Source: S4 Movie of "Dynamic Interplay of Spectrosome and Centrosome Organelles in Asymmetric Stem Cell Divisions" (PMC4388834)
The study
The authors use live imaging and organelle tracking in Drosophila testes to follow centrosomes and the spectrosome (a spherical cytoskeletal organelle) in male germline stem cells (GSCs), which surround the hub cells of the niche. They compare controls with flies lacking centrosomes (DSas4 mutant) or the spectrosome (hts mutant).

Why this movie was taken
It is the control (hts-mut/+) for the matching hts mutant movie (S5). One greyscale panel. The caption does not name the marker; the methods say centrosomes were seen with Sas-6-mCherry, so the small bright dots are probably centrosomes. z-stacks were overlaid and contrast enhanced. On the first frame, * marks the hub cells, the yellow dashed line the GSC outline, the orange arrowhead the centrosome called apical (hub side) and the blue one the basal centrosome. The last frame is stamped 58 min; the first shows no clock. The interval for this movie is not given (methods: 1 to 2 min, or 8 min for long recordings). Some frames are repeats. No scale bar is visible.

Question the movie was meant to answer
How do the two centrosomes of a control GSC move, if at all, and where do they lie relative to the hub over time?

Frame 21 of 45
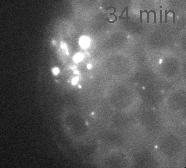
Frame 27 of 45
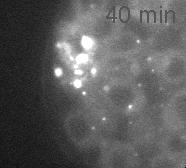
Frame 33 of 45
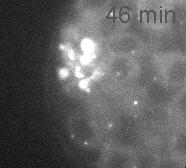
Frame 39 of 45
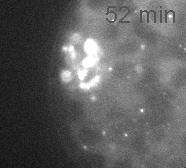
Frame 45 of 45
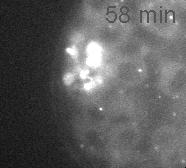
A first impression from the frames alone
A hub-side centrosome leaves the niche and heads toward the sister cell minutes after division. Seen: the probable apical dot sits close to the lowest hub body at 50 min. It is slightly farther out at 52–54 min, and by 58 min a sharp dot lies at about twice the 54 min distance, while that hub body hardly moves. The path points toward the junction of the two lobes outlined at 52 min. Established: male GSCs normally keep the mother centrosome near the hub, and the daughter centrosome migrates basally after duplication. Inference: three readings compete. The daughter centrosome may be making its normal basal migration unusually soon after anaphase. The whole apical centrosome may be released from the hub for a time. It may also be making an excursion toward the intercellular bridge, as described for centrioles in some cultured cells before abscission. The movie ends before these can be separated, and the dot that would show niche retention is lost.

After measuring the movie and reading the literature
Stem cell's centrosome may split soon after division
In one dividing fly testis stem cell, a dot beside the niche is seen as two about eight to ten minutes after the cell begins to pull apart, and one then moves away, but it is not proven that the two dots are halves of one centrosome.

In the fly testis, each germline stem cell keeps one centrosome against the hub, the niche, and sends the other to the far side. The question is when the single centrosome inherited at division becomes two separated ones.

What is missing comes first. To show a split needs unprojected stacks, a membrane marker, a centriole-age label and more divisions. None is available here. The repeat test gave 0 clear cases in 2 other movies: S5 is ambiguous and S6 unusable.

The outward movement is seen. In one cell, the outer dot's distance from the hub edge goes from 6.4 px at 50 min to 14.4 at 56 and 21.5 at 58, while hub registration moves about 2 px. The frames are distinct. But at 54 min there are two dots 4.7 px apart, and at 56 min, a frame the first reader was not shown, one is at the hub rim and the other 10.9 px away. So the picture may be of a centrosome splitting rather than leaving. Poles move apart from 44-46 min, so the pair is resolved 8-10 min after anaphase begins.

Several measurements go against this. The inner dot is no stronger than other hub-rim dots of the same frames. It dims by half and is not detected at 58 min, although a copy injected there reached 7 MAD at 18 of 25 positions. The blurred dot at 52 min lies farther out than the pair's midpoint at 54 min, a backward step. The split itself is not seen.

The source paper plots pooled speeds and hub distances that contain such movement (Fig 5) and interphase misorientation (Fig 4); in the text read it does not time separation after division.

The nearest known case is in female germline stem cells, where the centrosome separates a few minutes after telophase. That paper places the male event in G2, citing an article I could not open. Male stem cells enter S phase before cytokinesis ends, so an early split is plausible.

Inference: early separation in this one cell, about 0.5. Whole-centrosome release beside a hub fragment (0.2) and a dot from another cell (0.2) remain open; a bridge excursion has no marker here. Whether the dots share an origin, which is older, and what moves them are untested. What is left as new is one possible male case, worth a check with an age label and full stacks for 30 min after anaphase.

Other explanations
1) The whole centrosome leaves the hub for a time and the inner dot is hub material (0.2). For: rim dots of equal strength in the same frames and no inner dot at 58 min. Against: the inner dot appears in two successive frames near where the apical centrosome had been.
2) The moving dot, or one of the pair, belongs to another cell or depth (0.2). For: focus jumps, many moving dots, no membrane marker, the backward step at 52-54 min, basal dot lost in some frames. Against: a mostly stepwise path from the apical position.
3) Excursion to the intercellular bridge (0.05). The direction is compatible; no bridge marker, and the movie ends before arrival. In mammalian lines this was occasional and not needed for abscission. It could also be one half of a split.
4) Tissue drift or repeated frames (under 0.05): hub registration moves about 2 px, and frames 43-45 are distinct.

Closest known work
Nearest, PMC8489027 (opened): live female GSCs; in all cases analysed the centrosome separates a few minutes after telophase (22.7±1.8 min, anaphase at 10.6 min on the same clock), before centriole duplication, with the sister almost in synchrony. Similar timing after anaphase (about 12 min there, 8-10 min here). Differs: ovary. It states that in male GSCs separation occurs in G2 after duplication, citing Yamashita 2007. Left as new: one possible early separation in a male GSC.
PMC4391501 (opened): male GSCs enter S phase before cytokinesis, with an extremely short G1; makes early separation plausible.
PMC7881172 (opened) and PMC7535930 (opened): mother centrosome stays by the hub, daughter migrates away; no timing in minutes in the passages read.
PMC5235350 (opened) and PMC2930853 (opened): GSC centrosome asymmetry and orientation; no timing in the passages read.
PMC2893098 (opened): centrioles separate after furrowing in about 90% of dividing mammalian cells; bridge visits occasional.
Not available: PMC2563045 (Yamashita 2007), PMC2064101, PMC3890347 and PMC2712891, so an earlier male description cannot be excluded.

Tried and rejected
Drift as the cause: no, about 2 px. Blurred dot at 50-52 min as an already elongated pair: axis widths 1.60/2.22 px at 50 min and 1.83/1.90 at 52; inconclusive, out of focus. Missing inner dot at 58 min, tested by injection: 18 of 25 positions reached 7 MAD, so absence counts against a same-brightness dot in clear cytoplasm, but not against a dimmer or glare-hidden one. Inner dot against other hub-rim dots: not stronger. Matching pair in the gonialblast (104,132 and 126,135 at 52 min; 105,135 and 126,136 at 54): could be a synchronous split or a neighbour's dot; not used. S5 and S6: no clean repeat.

